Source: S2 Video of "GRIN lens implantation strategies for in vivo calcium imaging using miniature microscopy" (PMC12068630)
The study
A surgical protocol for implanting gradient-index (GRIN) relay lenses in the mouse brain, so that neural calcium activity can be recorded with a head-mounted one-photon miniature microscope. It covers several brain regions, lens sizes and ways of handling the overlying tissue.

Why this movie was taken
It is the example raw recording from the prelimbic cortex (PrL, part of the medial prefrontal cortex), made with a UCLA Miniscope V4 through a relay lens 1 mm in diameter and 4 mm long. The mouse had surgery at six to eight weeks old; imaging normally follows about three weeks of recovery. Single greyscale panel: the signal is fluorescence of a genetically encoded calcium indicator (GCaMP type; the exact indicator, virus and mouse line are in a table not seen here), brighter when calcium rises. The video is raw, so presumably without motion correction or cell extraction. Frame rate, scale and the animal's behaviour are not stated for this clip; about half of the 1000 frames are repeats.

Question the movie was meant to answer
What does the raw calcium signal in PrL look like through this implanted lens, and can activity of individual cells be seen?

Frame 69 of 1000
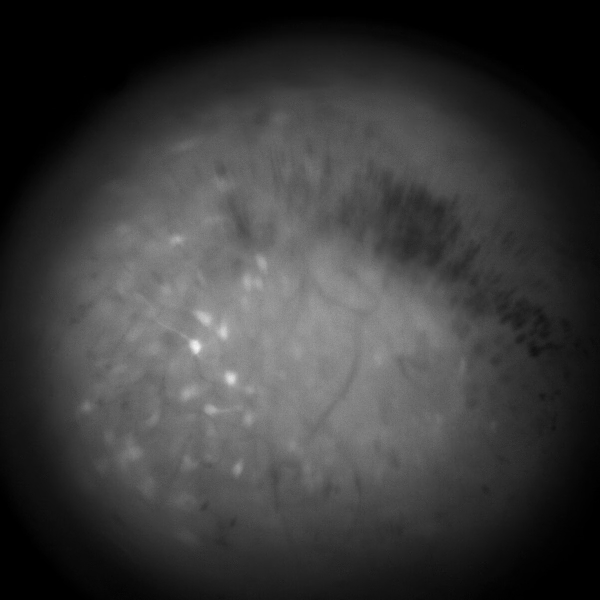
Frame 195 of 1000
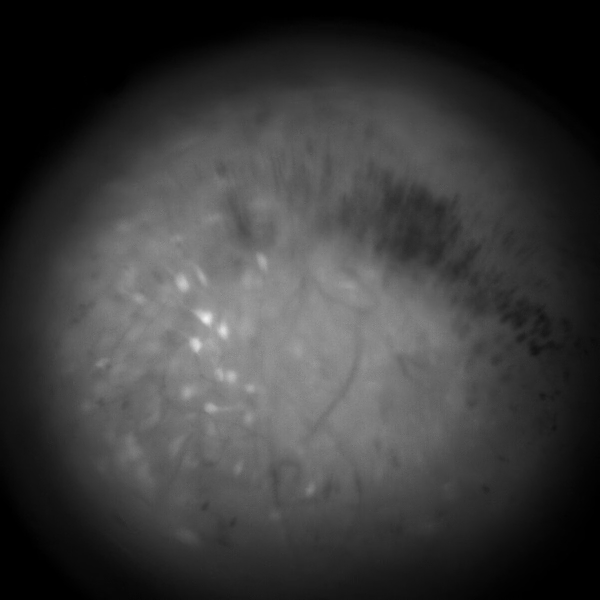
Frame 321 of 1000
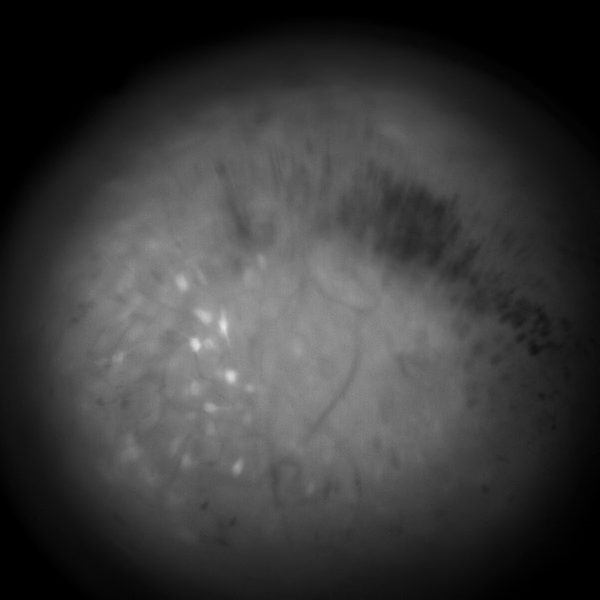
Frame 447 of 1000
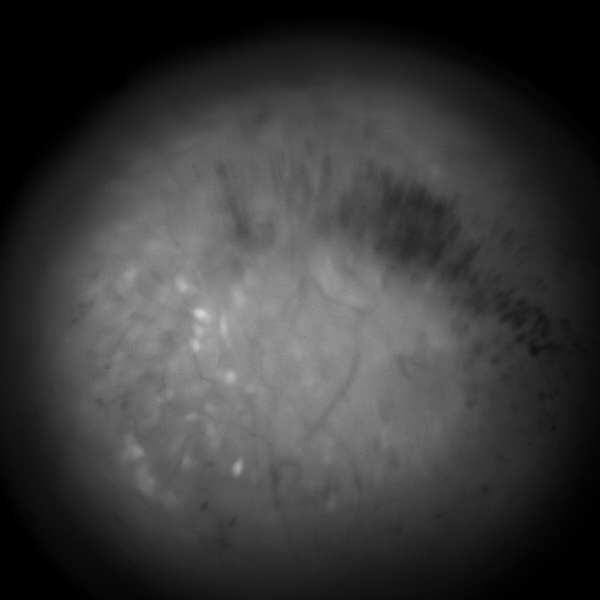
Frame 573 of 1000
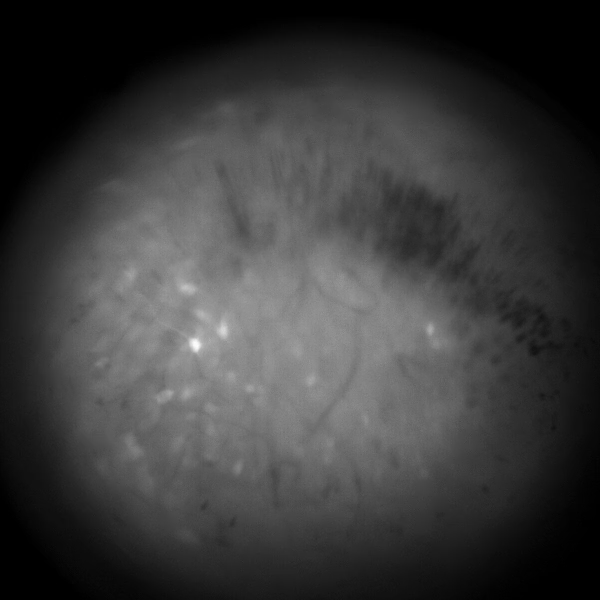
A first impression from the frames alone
The large vessel becomes more continuous while nearby cells go quiet and stay quiet. Seen: in frames 1-143 the vessel is a short, soft dark streak, with a pale blob near its upper end in several frames. From about frames 229-321 it becomes a longer, clearer dark line, with a distinct round dark patch at its lower end, and it stays so to frame 999. Over the same period the somata beside it, active in frames 1-257, fade by about frame 343 and show no comparable return. The wedge-shaped soma also fades for good after its peak near frame 165. Established: haemoglobin absorbs excitation and emission light, so a wider or fuller vessel would darken its path and shade nearby cells, and a small depth shift would change which structures are sharp. Inference: the cause could be vessel dilation or filling, slow axial drift, or loss of an out-of-focus active cell whose glow had hidden the vessel. The notes used steady vessels as the control against focus change, so this needs separating. The repeated sharp return of the long-process and compact somata argues against a large drift.

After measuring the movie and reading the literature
Fading glowing spot uncovers an unchanged blood vessel
A blood vessel seems to grow longer in this mouse prefrontal recording, but no change in the vessel is detected: one glowing, cell-sized spot lay across its upper part and then faded, uncovering it.

The first reader saw a vessel in prelimbic cortex become longer and clearer while cells beside it went quiet, and offered dilation, focus drift, or loss of an overlying glow. For this one vessel, the measurements pick the third. The deciding experiment, a calcium-independent colour channel, does not exist for this movie.

The vessel was not short at the start. Its upper tip is dark from the first frames and its lower end is about as dark as it will ever be; a pale round spot crosses the part between. Subtracting later from early frames leaves a compact, cell-sized disc there. Contrast in the gap first falls as the spot brightens, then recovers as it fades.

Measured only beside the vessel, the spot predicts gap contrast with r = -0.997, and -0.961 for changes. Removing its contribution leaves 0.139, 0.138 and 0.136 early, middle and late. Of 236 bright sources it follows the gap best, though a neighbour has similar timing. A synthetic spot added to late frames hides the vessel again, somewhat too strongly. That the spot is a neuron, and on which side of the vessel it lies, is untested.

Some results cut the other way. Contrast in the uncovered middle segments falls slightly; glow of side cells accounts for it. Flanks dim by up to 9%, most beside the covered gap. Sharpness is steady in two fixed regions but varies in others, without a common pattern, so small drift remains possible. Width at the tip and lower end has no step, but a change below about 5% would be missed. The round dark patch was there from frame 1 and did not strengthen.

Seven of nine named nearby sources fade without a clear return; two rise again, one faintly. The seven peak at frames 5 to 219 and decay separately, as individual calcium transients do. Fading is only weakly enriched near the vessel (9 of 12 against 49 of 111; Fisher p = 0.065), in a place chosen after the fact. Why the cells stop is untested; Fig 5F shows that long silences are usual.

None of five other movies repeats near-complete hiding; two show partial cases. The paper does not report it, and its Fig 5D shows the vessel uncovered. The nearest paper opened, CNMF-E (PMC5871355), already describes mixing of cell, background and vessel signals. What remains is a single clear example: in raw miniscope video, demix cells before measuring a vessel.

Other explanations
Dilation or filling (about 2% as main cause). Against: width of tip and lower end has no step; corrected contrast is flat in all 6 segments. Not excluded: width change under about 5%. A calcium-independent wavelength, the decisive test, does not exist for this movie.
Axial drift (about 3%). Against: sharpness of the upper vessel group (0.97-1.03) and right dark spots (0.99-1.02) has no trend. Against my reading: sharpness is not flat everywhere. The curved vessel varies 0.94-1.13, the bottom patch falls from a 1.085 maximum to 0.94, and the low vessel and dark patch drift a few per cent (1.04 to 0.98; 1.05 to 0.97-0.99). These changes do not agree in sign or time; cell glow over them is my inference, not tested. Small drift is not excluded.
Vessel shading of neighbours (under 2%). Against: the fading cells peak at frames 5-219 and decay separately. Flanks do dim early to mid by 1.3-9.1%, most beside the covered gap (9.1 and 6.3%), against 1.3% globally; spot and side-cell glow in the flanks explains this most simply, but it was not separated.
Silencing of cells near the vessel as a group. For: within 50 px, 9 of 12 early-active peaks fall below 35% of their early peak against 49 of 111 elsewhere (Fisher p=0.065, Mann-Whitney p=0.021). Against: the place was chosen because cells faded, neighbouring peaks may not be independent, and 86 peaks are late-only. Ordinary intermittent activity is enough (about 85%), but cause is untested: no behaviour record.

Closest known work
Nearest, opened (passages): PMC5871355 (CNMF-E). It says one-photon microendoscope signals mix cells, out-of-focus light, vessel haemodynamics and z drift, and demixes overlapping sources. Same principle; it was not seen to show one source hiding a vessel. What is left as new is only this single example.
PMC12119086, opened (passages): vessel shadows and dilation alter fluorescence. The converse case.
PMC9205633 (Minian), opened (passages): vessels as possible landmarks for motion correction; no masking by cells in the passages read.
PMC7842953, search result only, not opened.
Five searches found no paper devoted to this masking; that is not proof that none exists.

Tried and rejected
Width by Gaussian fit in six segments: usable at tip and lower end (stretch control of 5-20%), unstable at 45-60 px and inside the gap while covered. Regression on the on-vessel spot trace was partly circular and is replaced by the off-vessel version. Soma width as a focus test (spindle 3.9->3.1 px while fading) depends on a threshold once dim and is not relied on. Population test: weak. Automatic scan for hidden dark ridges recovered this site but also many gaps between cells, so its counts are not evidence; sites were judged by eye. Global brightness falls 1.3% early to mid and rises after about fr 850, so large bleaching is not seen. Some pixels reach 255 elsewhere; the vessel strip is near 80-130.

